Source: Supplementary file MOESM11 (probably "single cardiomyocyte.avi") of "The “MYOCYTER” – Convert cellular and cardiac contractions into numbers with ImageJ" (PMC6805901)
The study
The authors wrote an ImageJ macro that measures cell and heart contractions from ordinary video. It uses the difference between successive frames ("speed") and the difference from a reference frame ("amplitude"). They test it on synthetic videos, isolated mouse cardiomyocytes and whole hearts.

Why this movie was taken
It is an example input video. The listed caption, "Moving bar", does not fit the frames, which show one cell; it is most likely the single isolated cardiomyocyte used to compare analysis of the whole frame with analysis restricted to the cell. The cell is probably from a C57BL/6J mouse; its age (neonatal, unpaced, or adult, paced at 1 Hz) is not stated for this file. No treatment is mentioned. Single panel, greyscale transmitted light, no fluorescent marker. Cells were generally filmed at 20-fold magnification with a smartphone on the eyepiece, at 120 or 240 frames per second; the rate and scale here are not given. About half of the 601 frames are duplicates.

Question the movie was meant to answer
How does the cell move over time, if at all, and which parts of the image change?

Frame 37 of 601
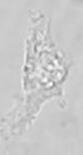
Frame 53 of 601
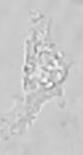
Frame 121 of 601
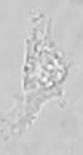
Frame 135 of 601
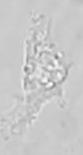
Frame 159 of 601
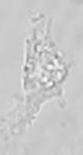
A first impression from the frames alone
Twitch size and duration stay nearly constant while the preceding interval varies about twofold. Seen: visible shortening starts near frames 37, 123, 233, 337, 389, 465 and 567, giving intervals of about 85, 110, 104, 52, 77 and 102 frames. Peak displacement agrees within a few per cent and width at half height is about 8-9 frames in every beat, including the early one at 389. Known: cardiomyocyte contraction often depends on interval, because an early beat may find calcium channels, ryanodine receptors and sarcoplasmic reticulum stores incompletely recovered, and a long rest can strengthen or weaken the next beat. Inference: recovery is probably complete within about 52 frames. Alternatively, geometry or elastic resistance limits displacement, so that differences in calcium or force are hidden.

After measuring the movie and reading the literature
Irregular heart-cell beats are nearly the same size
One heart cell beat at irregular intervals of 0.43 to 0.92 seconds, yet its seven twitches were almost the same size; the single early one was only about 4% smaller, and the paper already plots these beats.

What makes the early beat slightly weaker cannot be tested here: the movie records motion, not calcium or force, and holds one early beat from one cell.

That cell, probably a neonatal unpaced mouse cardiomyocyte, twitches seven times in five seconds. Its intervals are 85, 110, 104, 52, 77 and 102 frames. Fig. 2A gives 120 frames per second, so pauses run from 0.43 to 0.92 s. All seven twitches are nearly equal: whole-cell size spans about 2%, half-width 8.6-9.35 frames, and peaks at six tracked points have CVs of 1.6-2.6%. No frames repeat.

The early beat does differ slightly. Fitted with sampling phase allowed for, it is 0.964 of usual size and smallest at six of six points; its time course is 0.970, shortest at four of six. Synthetic movies with identical beats and real noise gave 0.994-1.010 in eight of eight runs, and imposed deficits were recovered.

Several results limit this. Size has no graded relation to interval: r is 0.60, and -0.15 without the early beat. Duration does follow interval (r 0.88; 0.87-0.91 with any beat removed), but weakly at two points. RMS image difference does not rank the early beat smallest or narrowest, and a poorly tracked left-edge dot moved most in that beat.

Constancy does not repeat in either irregular cell of MOESM12. In the lower cell size and width rise with interval (rho 0.79 and 0.87, n = 8), size falling to 0.76 of mean after 28 frames. In the upper cell size varies without clear relation to interval (rho 0.45, n = 10). Paced adult cells have near-constant intervals.

The best reading is near-complete mechanical restitution over these pauses in this cell, at about 60%. Elastic or geometric limits on shortening may hide larger differences, and slow lengthening during long pauses explains part of the deficit. 'Recovery complete' is too strong: displacement was about 96% of usual, and recovery was not measured.

The paper prints these beats twice, in Fig. 2A and Fig. 3F, with near-equal peaks, to illustrate and compare software. It does not analyse them against interval in the text read. Video of mouse sinoatrial tissue already relates contraction strength to interval, mostly positively but sometimes weakly (PMC5968354). This cell fits that range. What remains is a hint, clear in one of three cells, that duration tracks interval better than size. Interest is low.

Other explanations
1. Geometry or elastic load limits displacement and hides differences in force (about 25%). For: early-beat end-systolic positions are 0.954-0.994 of the other beats. Against: duration still varies and a small deficit shows, so the readout is not fully clamped. Not excluded; needs force data.
2. Incomplete relaxation as sole cause of the deficit (about 10%). For: resting position creeps by 0.1-0.2 px in long pauses and correlates negatively with interval at most points; sloping baselines are printed in Figs 2A and 3F. Against: the early end-systolic position is lower too.
3. Sampling phase or noise (under 5%). It does set apparent upstroke speed, but 8 of 8 pixel-level nulls do not produce the deficit.
4. Copied or looped beats: rejected, no repeated frames.
5. Regular external pacing: unlikely, the intervals vary twofold, whereas the paced adult movies give 116-122 frames.

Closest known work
PMC5968354 (opened) is nearest: high-speed video of mouse sinoatrial node tissue, contraction strength plotted against beat-to-beat interval per preparation, mostly positive correlations, some weak or negative. Same question and similar readout; differs in being tissue, with many beats. Left as new: only a single-cell example with a small duration effect.
PMC9067505 (opened): rabbit atrial calcium-release and current recovery; no mechanics.
PMC5641936 (opened): neonatal mouse action potential restitution model; no contraction.
PMC5805275 MUSCLEMOTION (opened): similar motion readout; no interval dependence in the passages read.
PMC9730902 (opened): neonatal rat myocytes, beat force and interval variability; not plotted against each other in the passages read.
PMC8178324 (not opened, abstract opening only): intervals of isolated mouse cardiomyocytes.

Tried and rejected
Repeated or spliced frames (none). Drift (resting position moves by about 0.2 px at most). Tracker with a 6 px limit (saturated, repeated). Peak speed against interval (set by sampling phase). A graded size-interval relation (vanishes without the early beat). Trace-scaling test superseded by the pixel-level test. Left-edge dot left out of the joint fit because it moves only about 1.5 px and tracks with double peaks; it ran against the reading and is reported. Adult paced movies (intervals too constant). PMC3378301 could not be opened.

